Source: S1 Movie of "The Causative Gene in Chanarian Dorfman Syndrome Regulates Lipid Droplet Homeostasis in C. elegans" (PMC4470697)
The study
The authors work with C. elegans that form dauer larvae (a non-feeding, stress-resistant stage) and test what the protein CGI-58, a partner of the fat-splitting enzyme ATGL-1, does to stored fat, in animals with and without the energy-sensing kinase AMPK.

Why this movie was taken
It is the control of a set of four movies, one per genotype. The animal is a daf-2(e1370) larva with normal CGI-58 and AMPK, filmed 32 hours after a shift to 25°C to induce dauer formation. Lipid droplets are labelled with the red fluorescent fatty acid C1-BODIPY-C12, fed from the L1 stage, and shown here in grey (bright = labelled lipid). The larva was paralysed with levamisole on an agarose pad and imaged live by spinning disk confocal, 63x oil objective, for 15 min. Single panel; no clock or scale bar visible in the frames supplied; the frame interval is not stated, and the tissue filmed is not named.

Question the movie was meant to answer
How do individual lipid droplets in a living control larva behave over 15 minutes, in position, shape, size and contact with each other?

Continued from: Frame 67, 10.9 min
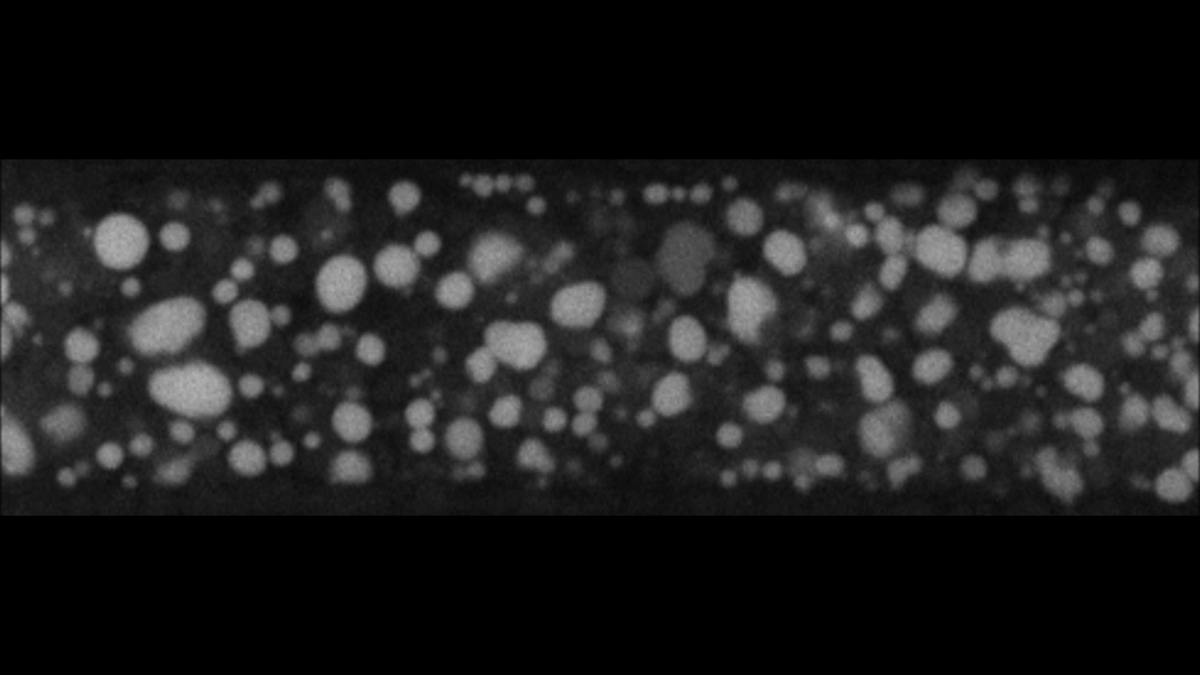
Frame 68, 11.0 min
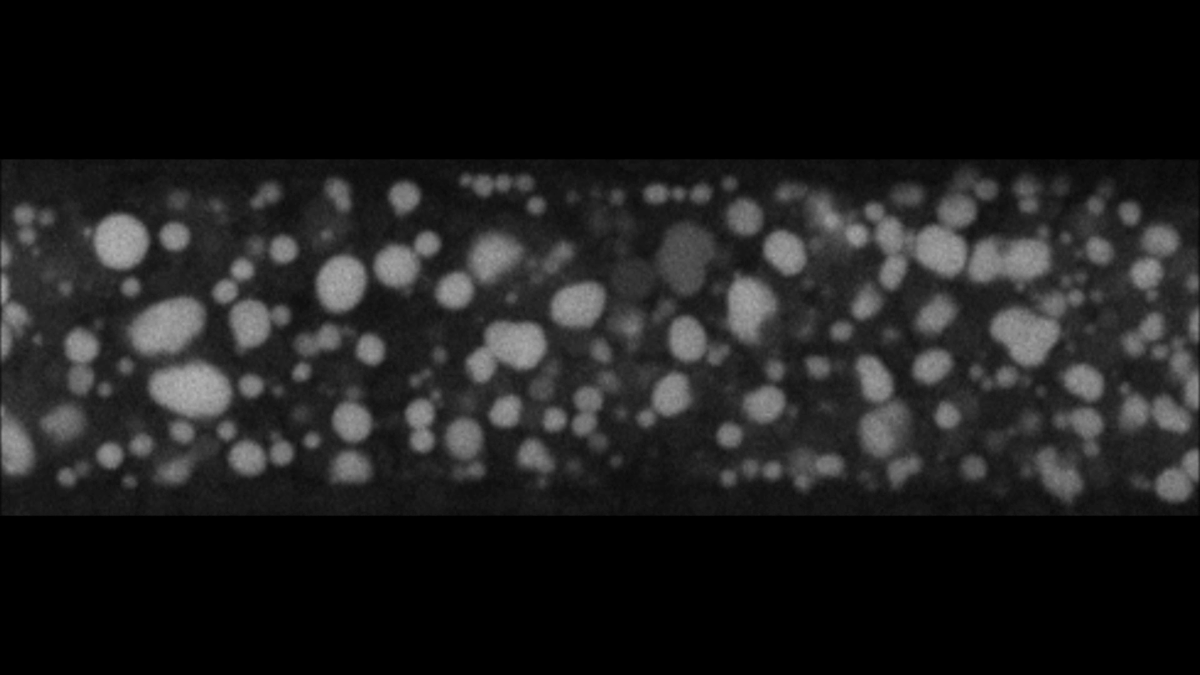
The larva's fat store cannot be followed over these few seconds, because the same picture, down to its noise grain, is simply held. The animal was imaged about once a minute, so this interval offers no new evidence on motion, fusion or lipolysis, and it is no test of coalescence.

That sampling matters for how the droplets are read. A droplet that darted away and returned, or two that touched and parted, could do so unseen between images. A completed merger would still be caught, because it leaves one larger body where two had been. In this held picture the three-lobed group is still triangular, a large mid-field droplet keeps its blunt, narrower end, and the small droplet near the broad oval one below it is still separate. Local confinement, adhesion, overlap in depth or a stalled fusion could explain these shapes.

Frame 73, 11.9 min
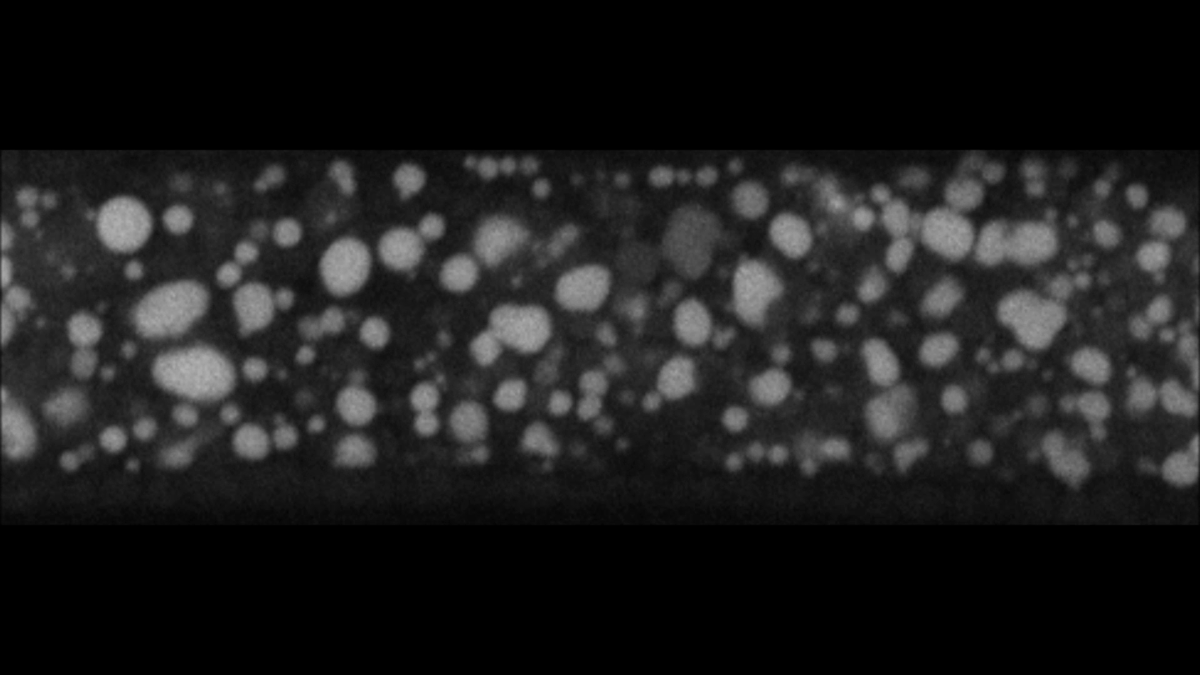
The larva's fat store remains without clear remodelling at nearly twelve minutes, even as the tissue holding it makes one of its larger movements. Nearly all the droplets shift together, mostly across the body, by about a third of the widest round droplet's diameter, and those at both edges travel about as far as those inside. The animal or its mount therefore probably moved as a unit, with frame alignment possibly contributing. Droplets at one end also move slightly farther lengthwise than those at the other, but the spacing grows by the same 0.4% across the body, so this is more likely image scaling than stretched tissue.

The tapered droplet's tip stays as prominent as a minute ago, with no sign of gradual absorption, and a separate small droplet adhering or overlapping remains likely. The nearby small pair stays in contact without merging, and both large ovals keep their shape. The dented droplet at the sparse gap stays about as elongated as in the last image. No droplet clearly fuses, divides or shrinks.

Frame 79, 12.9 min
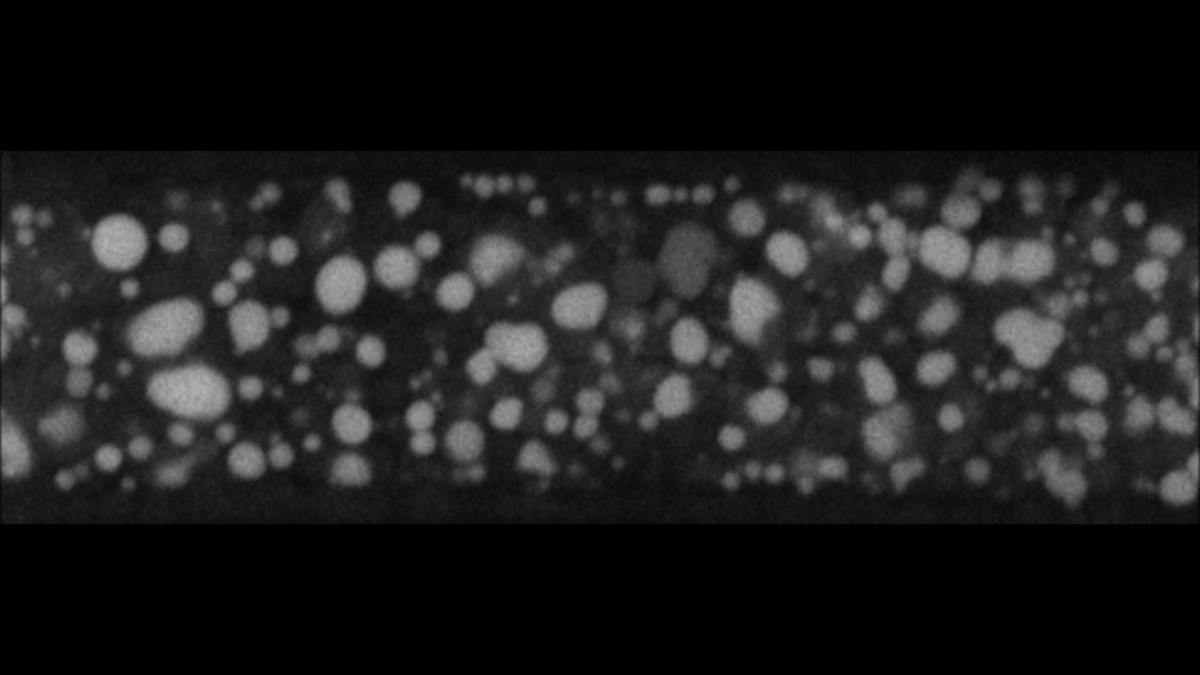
The larva's fat store stays without clear remodelling to nearly thirteen minutes, while the whole tissue moves back across the body by about a third of the widest round droplet's diameter, undoing the sideways shift of the minute before. Droplets at both edges and inside travel almost equally, again implicating the animal or its mount, or frame alignment. Because they move together, there is little shear between neighbours, so persistent contacts are only a weak test of adhesion. A very slight enlargement, equal along and across the body, is probably image scaling.

The tapered droplet keeps its tip, unchanged beyond image noise, which argues against steady absorption. The nearby small pair remains unmerged, and the ovals keep their shapes.

The large dim body has a fairly definite edge, whereas several defocused droplets look blurred. That favours a body containing less labelled lipid over focus alone, but cannot tell whether it is a lipid droplet. No droplet visibly fuses, divides or shrinks.

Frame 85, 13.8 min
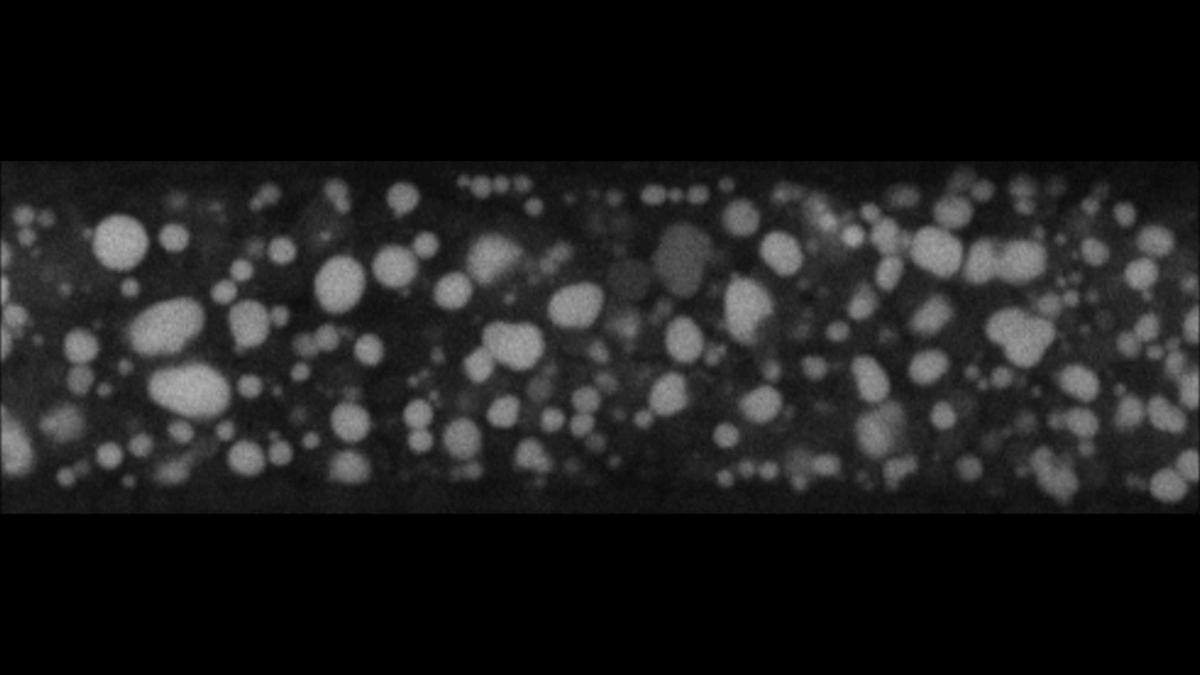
The larva's fat store stays without clear remodelling to nearly fourteen minutes. Droplets at one end move inward by nearly 1% of the field length, those midway less, and those at the other end hardly at all, while the rows along the two edges draw closer by the same 1% of their spacing. A body of nearly constant volume should widen as it shortens, unless it thickens in depth. Matching shrinkage in both directions, with changing margins, therefore points to image scaling or alignment rather than muscle contraction.

Droplets newly visible at that end were carried in from beyond the field rather than made there. Nearby, the three-lobed group keeps its notches and the small pair beside it stays unmerged, so these contacts remain stable without visible coalescence. The large dim body also persists. No droplet clearly splits or shrinks on its own.

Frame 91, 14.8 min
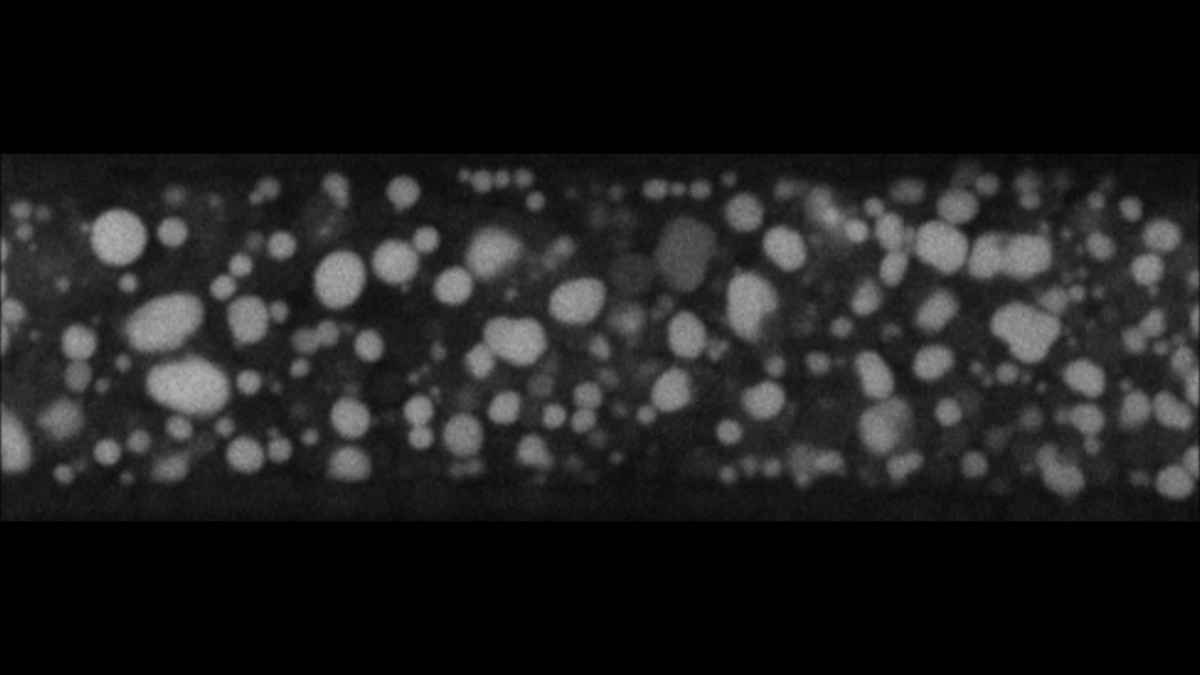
The larva's fat store ends nearly fifteen minutes of filming without clear remodelling. Its droplets spread apart by the same 0.8% along and across the body, while all shift sideways. This largely reverses the previous convergence, and image margins change again, so scaling or alignment remains likelier than muscle action.

The three-lobed group has a slightly shallower notch on one side but keeps the notch on the other, and the nearby double-lobed pair keeps its dent. The tapered droplet's tip is a little less prominent than in any earlier image; one image cannot tell a focus change from the start of absorption. Such lasting outlines fit separate coated droplets adhering, confined or overlapping, though a stalled fusion cannot be excluded. Both dim bodies persist without clear fading.

In this control, then, droplets mostly hold position, size and contacts, with no visible fusion, splitting or long-range transport. That gives a stable baseline for the other genotypes. Slow lipolysis or lipid exchange remains possible, and this movie alone cannot show whether CGI-58 or AMPK maintains the stability.

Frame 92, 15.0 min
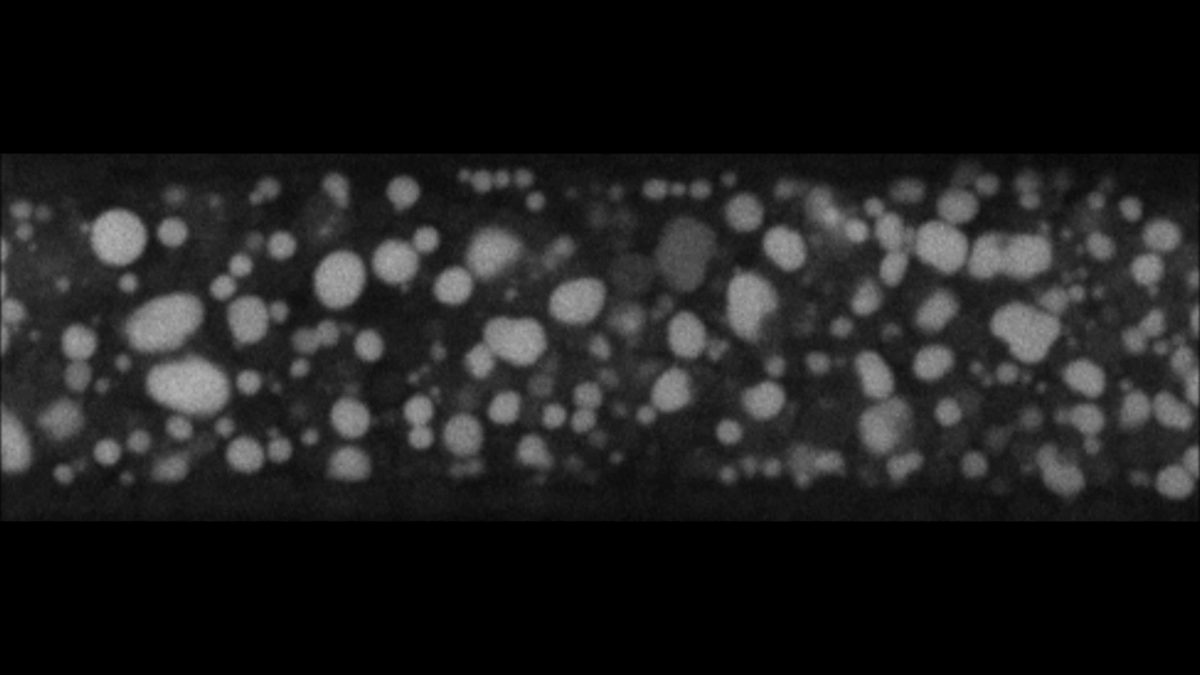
The larva's fat store shows nothing new over these last few seconds, because the final picture is simply held, so this interval adds no evidence of stability.

In that picture, one large mid-field droplet has a dent in one side, with a softer edge there than elsewhere. Surface tension would fill in such a dent on a free droplet, so an unlabelled organelle is probably pressing into it, or a second droplet overlaps it partly out of focus. The droplet is also about a tenth more elongated than at the start, so its surroundings or the depth sampled have probably changed slowly. The large dim body nearby also persists, its identity still unknown.

The fifteen-minute picture therefore stands: this control larva keeps its labelled fat in separate, mostly stationary droplets with lasting contacts. Fat use or lipid exchange too slow to change droplet size visibly remains possible.

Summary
A dauer-bound larva must live on stored fat, so it needs to hold its triglyceride safely and release it slowly. Each lipid droplet has a monolayer coat where, from other work, CGI-58 and ATGL-1 promote fat breakdown and AMPK restrains it in dauers (PMC4476745 for AMPK). Here the C1-BODIPY-C12-labelled store begins as many separate droplets of widely differing size, some round, others oval, lobed or touching. The larva was imaged about once a minute, sixteen times. Through these images the droplets keep their neighbours and approximate sizes. Once shared shifts are removed, sharply outlined droplets end within about 6% of the widest round droplet's diameter of where they began. The largest shared movement goes across the body near 12 minutes and back near 13. Small changes in spacing are equal along and across the body, so they are probably image scaling rather than muscle action. The one slow change is local: two large mid-field droplets become roughly a tenth more elongated, mostly between 8 and 11 minutes. Touching droplets stay unmerged. The droplets are probably confined by crowded cytoplasm and kept apart by their coats, neither of which is labelled. Slow lipolysis would escape notice.

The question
Individual droplets in this control mostly stay put, keep their shape and approximate size, and maintain their contacts. I saw no clear fusion, splitting, loss or independent long-range travel. The 0.0, 4.0, 9.9, 11.9 and 15.0 min frames show this best: the paired ovals, three-lobed group and small touching pairs remain recognisable once the shared shift and scaling are allowed for. The widest round droplet keeps its diameter to within about 2%, and the labelled signal does not fall. The answer is clear for large-scale behaviour in this one optical section at one-minute sampling, but partial overall. Brief excursions between images, slow size change, lipid exchange through contacts and events outside the plane are unresolved. In the companion film of a larva lacking both AMPK and CGI-58, at least two touching pairs merge within the same time, and one pair appears to merge in the CGI-58 mutant. Such events would therefore have been visible here. With one larva per genotype, that contrast suggests but cannot prove that CGI-58 or AMPK limits fusion.

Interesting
1. Two neighbouring bodies mid-field stay much dimmer than other droplets, the larger under half and the smaller about a fifth as bright above background. Neither fades over 15 minutes. They could be droplets filled before or after most label uptake. Lysosome-related organelles are less likely, because in other worms they take up fatty-acid BODIPY more strongly than lipid droplets do (PMC3004847). I am fairly sure the larger is not merely defocused, but unsure of its identity. Z-stacks with a droplet-coat marker and a gut-granule marker would test this.

2. Large ovals persist, about 1.6 times longer than wide and with axes in different directions, near a round droplet, and two droplets beside the sparse gap slowly lengthen. Local squeezing by organelles is moderately likely; overlap in depth, a small change of focus or slow rounding after an earlier merger is possible. Three-dimensional imaging with ER, yolk or cytoskeleton markers, or electron microscopy, could show what presses on them.

3. Small droplets persist against much larger ones. Their coats may limit fusion and lipid transfer, but fifteen minutes is a weak test of slow exchange, and contact in depth is unproven. Lobed shapes alone do not exclude fusion, because some merging pairs in the companion films stay peanut-shaped for at least three minutes. Bleaching one partner and following label recovery would measure dye exchange; hours-long volume tracking would test net fat transfer.

